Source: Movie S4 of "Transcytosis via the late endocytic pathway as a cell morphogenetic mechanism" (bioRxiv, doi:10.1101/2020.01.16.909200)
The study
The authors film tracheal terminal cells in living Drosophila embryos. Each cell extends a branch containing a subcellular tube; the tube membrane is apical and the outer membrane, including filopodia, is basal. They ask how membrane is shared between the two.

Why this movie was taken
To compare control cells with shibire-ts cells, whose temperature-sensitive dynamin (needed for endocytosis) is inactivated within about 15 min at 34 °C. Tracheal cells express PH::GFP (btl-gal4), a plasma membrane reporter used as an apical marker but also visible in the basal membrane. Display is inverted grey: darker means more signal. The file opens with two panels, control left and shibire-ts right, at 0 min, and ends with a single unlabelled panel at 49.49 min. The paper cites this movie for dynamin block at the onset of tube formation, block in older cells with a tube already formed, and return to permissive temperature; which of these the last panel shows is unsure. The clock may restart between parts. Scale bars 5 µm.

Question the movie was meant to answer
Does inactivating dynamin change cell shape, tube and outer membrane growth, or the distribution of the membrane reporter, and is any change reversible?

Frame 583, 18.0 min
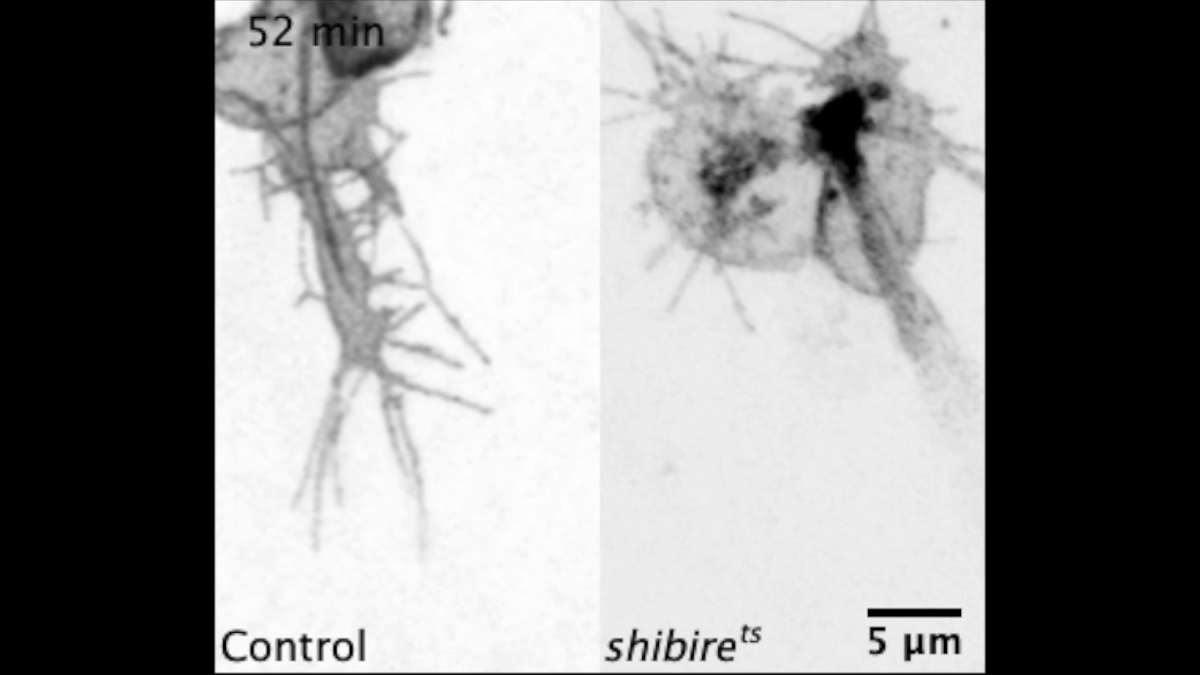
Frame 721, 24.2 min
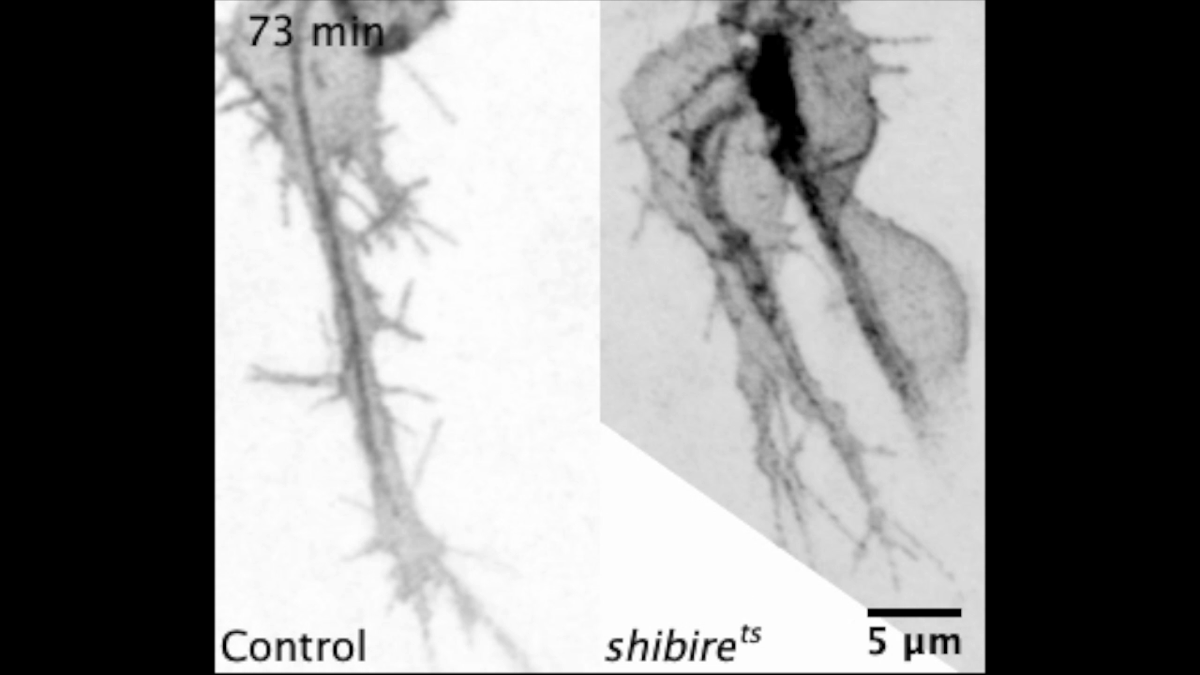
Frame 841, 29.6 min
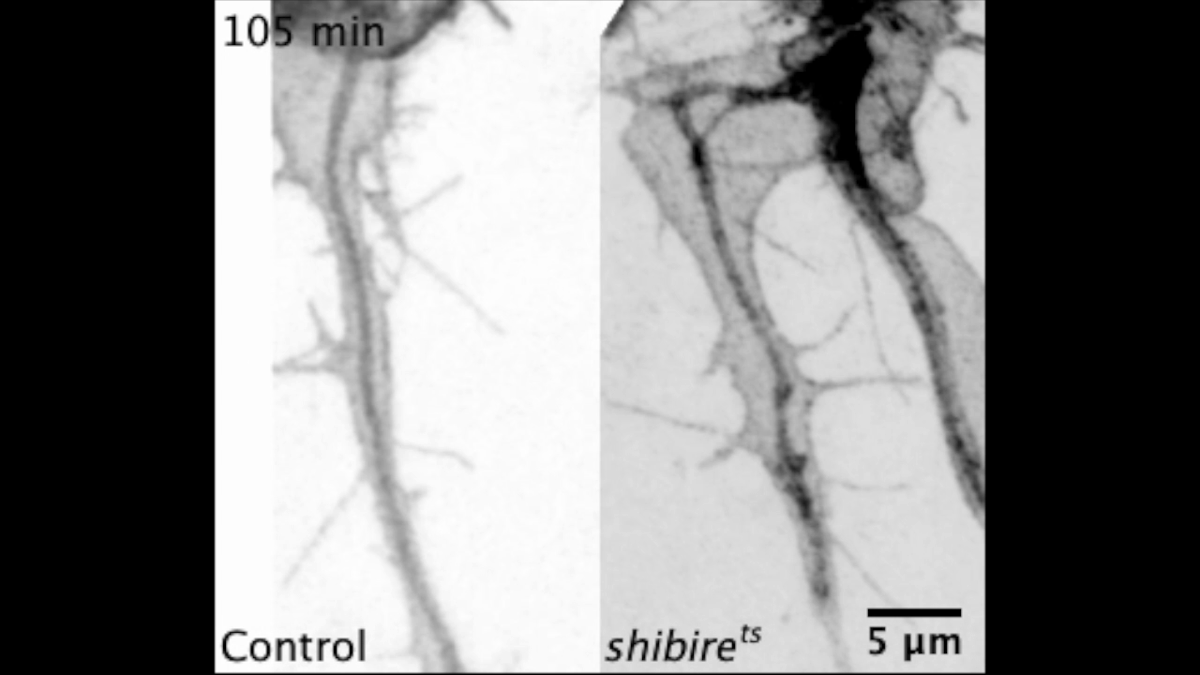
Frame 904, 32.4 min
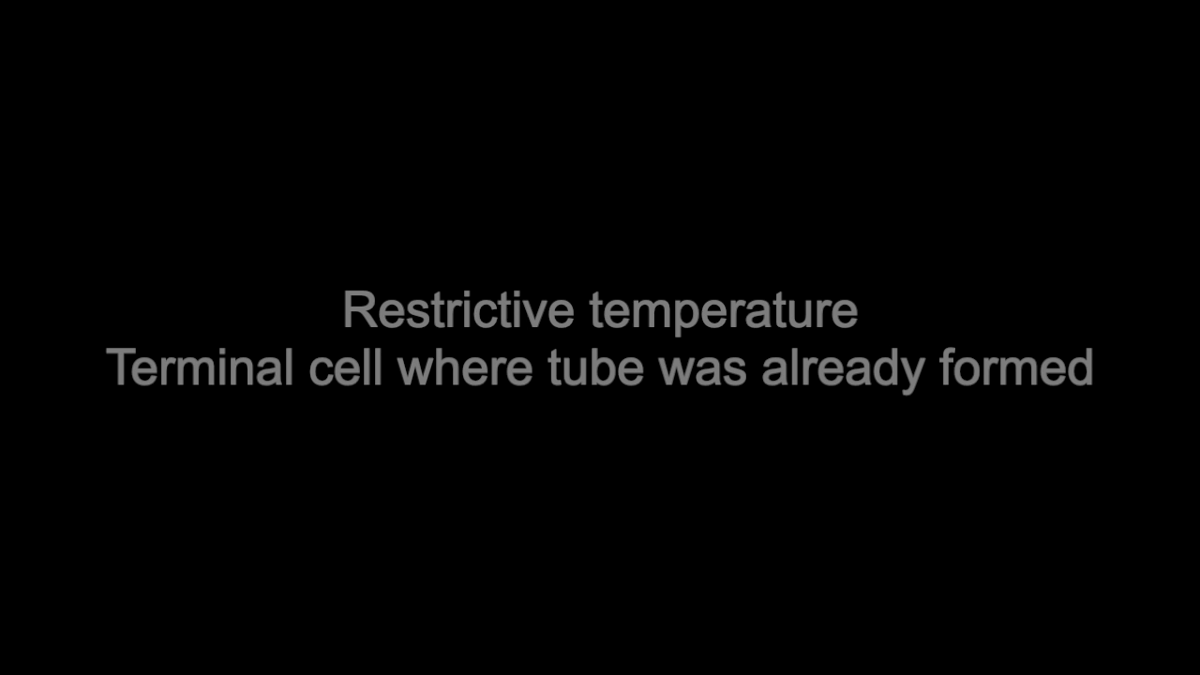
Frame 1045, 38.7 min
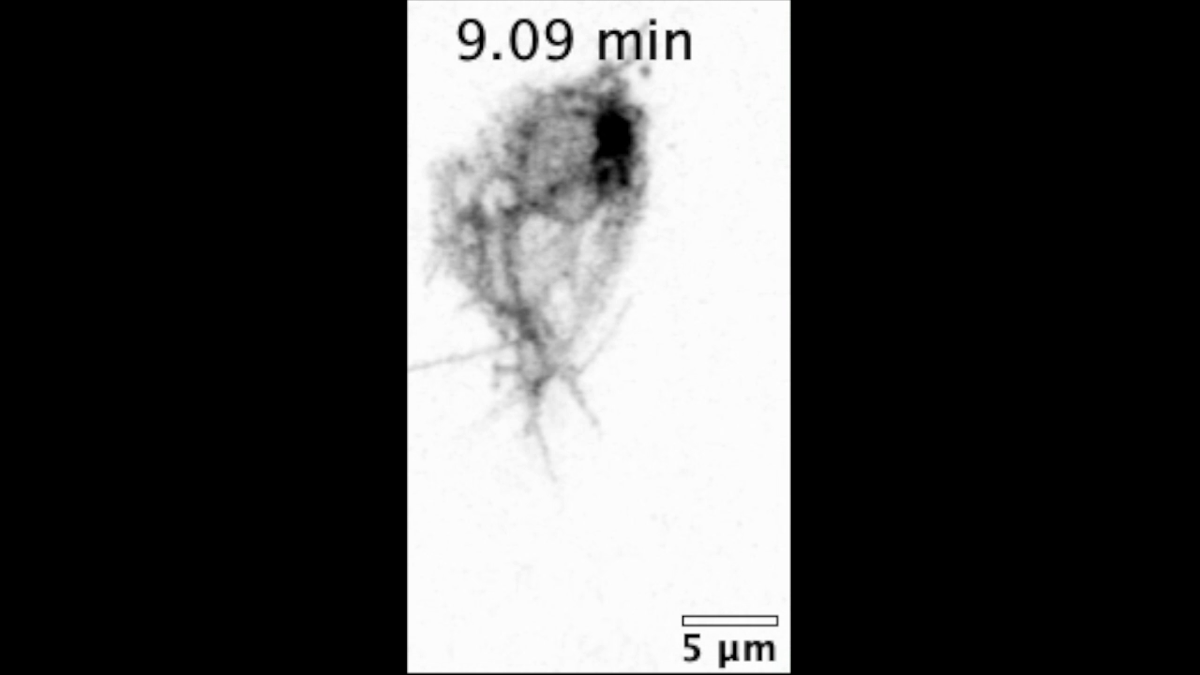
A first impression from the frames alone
Possible catch-up growth: the rescued branch extends faster than the control. Frames: the cell has only thin filopodia at 55-56 min, two processes about 10-15 µm long by 68-73 min and a tubed trunk by about 80 min. The control took from about 33 to 52 min to make about 13 µm and then advanced about 10 µm in 21 min. Inference: guidance, cytoskeleton and secretory supply may have stayed ready during the block, with stored membrane giving a burst once dynamin works. This is one cell pair, and the early processes include filopodial length.

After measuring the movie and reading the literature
Rescued tracheal branch grows fast, but not always
After dynamin is switched back on, 2 of 2 filmed fly tracheal cells pushed out a branch at about 1 µm per minute, somewhat faster than the 3 control cells measured, but 2 rescued cells shown as stills in the same paper stayed short, and no heat-shifted control exists to show that the block causes any speeding up.

A tracheal terminal cell deprived of dynamin stays round, keeps filopodia and piles up membrane inside. When dynamin returns it grows a branch. Does that branch only resume, or overshoot?

The decisive tests are absent: no heat-shifted, recovered wild-type cell was found, and only 2 recovering cells are filmed in the movies opened.

The pixels support the first reader's description of this one pair. For about ten minutes the recovering cell has only filopodia, some long and pointing along the future path. Two thicken, merge by about 74 min and become a tubed trunk. With filopodia removed, and measured from the junction at the cell base, the front advances at 1.09 µm/min between 63 and 79 min; other settings give 1.02 to 1.24. The control beside it peaks at 0.68 in any 14-minute window.

The second filmed recovery, in Movie S6, advances at 0.85 to 1.06 µm/min over 13 minutes, but 0.70 to 0.74 over 20 minutes. Two Movie S1 controls reach 0.78 and 0.61. The authors' control mean is 0.34 ± 0.08 µm/min, n=4. So 2 of 2 filmed recoveries beat 3 of 3 controls in their fastest stretch, by up to 1.8-fold, and the longer S6 windows overlap the best control. Controls grow in bouts; the first reader compared a burst with an average.

Still figures speak against a general burst. The recovering cell in Fig 7F spans about 17 µm at +30 min, against about 24 µm for a control at 30 min, and the cell in Fig S4F is short at +40 min. Shorter blocks or younger embryos could explain this, but that is a guess.

The cause is untested. Recovery was at 23 °C with ice-cold water after 34 °C. The proposed membrane store finds no support: the internal pool shrinks at most slightly during outgrowth and later grows, while the outer area rises from 79 to 138 µm² in 17 minutes; clipping makes this weak evidence. FGF signalling that stays on (dpERK), continuing membrane delivery (Fig 3D) and ready filopodia fit the sequence as well.

The paper says growth is reversible and shows end points but no recovery speed was found there, nor in the EMBO J passages read or in searches. What is new is a rate in two films. It is not evidence for catch-up growth as a rule.

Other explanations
1. Normal bout-like growth seen at its fastest window, with movies chosen as clear recoveries. For: controls switch between 0.1-0.3 and 0.7-0.8 µm/min; S1 Src comes within about 30% of S4; longer S6 windows overlap it; stills show short recoveries. Against: 2 of 2 filmed recoveries exceed all 3 controls in their fastest window. About 40%.
2. Temperature or age: 25-50 min at 34 °C, then 23 °C with ice-cold water; the Fig 3A control has no 34 °C label. Against: the bout occurs at the lower temperature. About 20% as main cause.
3. Measurement: thickening of filopodia counted as front advance. Against: settings give 1.02-1.24 and the front still advances at 75-79 min. Explains part of the size.
4. Undeclared gap at the switch: changes lag only.
5. Stored apical membrane released basally. For: fits the transcytosis model; FYVE vesicles exceed control in recovery (Fig 7H). Against: no drain of the pool; the Fig 7F cell, from that same experiment, is short.

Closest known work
PMC7429744 (opened, passages): EMBO J version of the source; same experiment and the same statement that growth is reversible. What is left as new is only a rate for the regrowth and its comparison with control bouts. PMC5931541 (abstract only): endocytic scission and seamless tube elongation in C. elegans, no release experiment in the abstract. PMC11474054 (abstract only): larval terminal cell growth. PMC4441005 (abstract only): whole-animal catch-up growth, analogy only. Searches match titles and abstracts of open papers only.

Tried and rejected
Lenient thresholds merged filopodia in the control and followed the stalk in the mutant; replaced by local thresholds and a sector mask. S4 control times in a check for frames 331-427 were about 5 min wrong; corrected in a check. Automatic junction tracking in S1 Src followed the stalk; hand-read positions used. S6 slopes before recovery are contaminated by the stalk. Pool test limited by clipping (70-85% of junction pixels near black) and early points by an anchor shift at 53 min. S1 Src in the image frame, not relative to its junction, peaks at only 0.56, showing how much the anchor matters. Late cell at 34 °C: about 15 to 24 µm in 40 min, about 0.2 µm/min, so the measure detects slow growth, and also shows that growth under block is not zero in older cells.

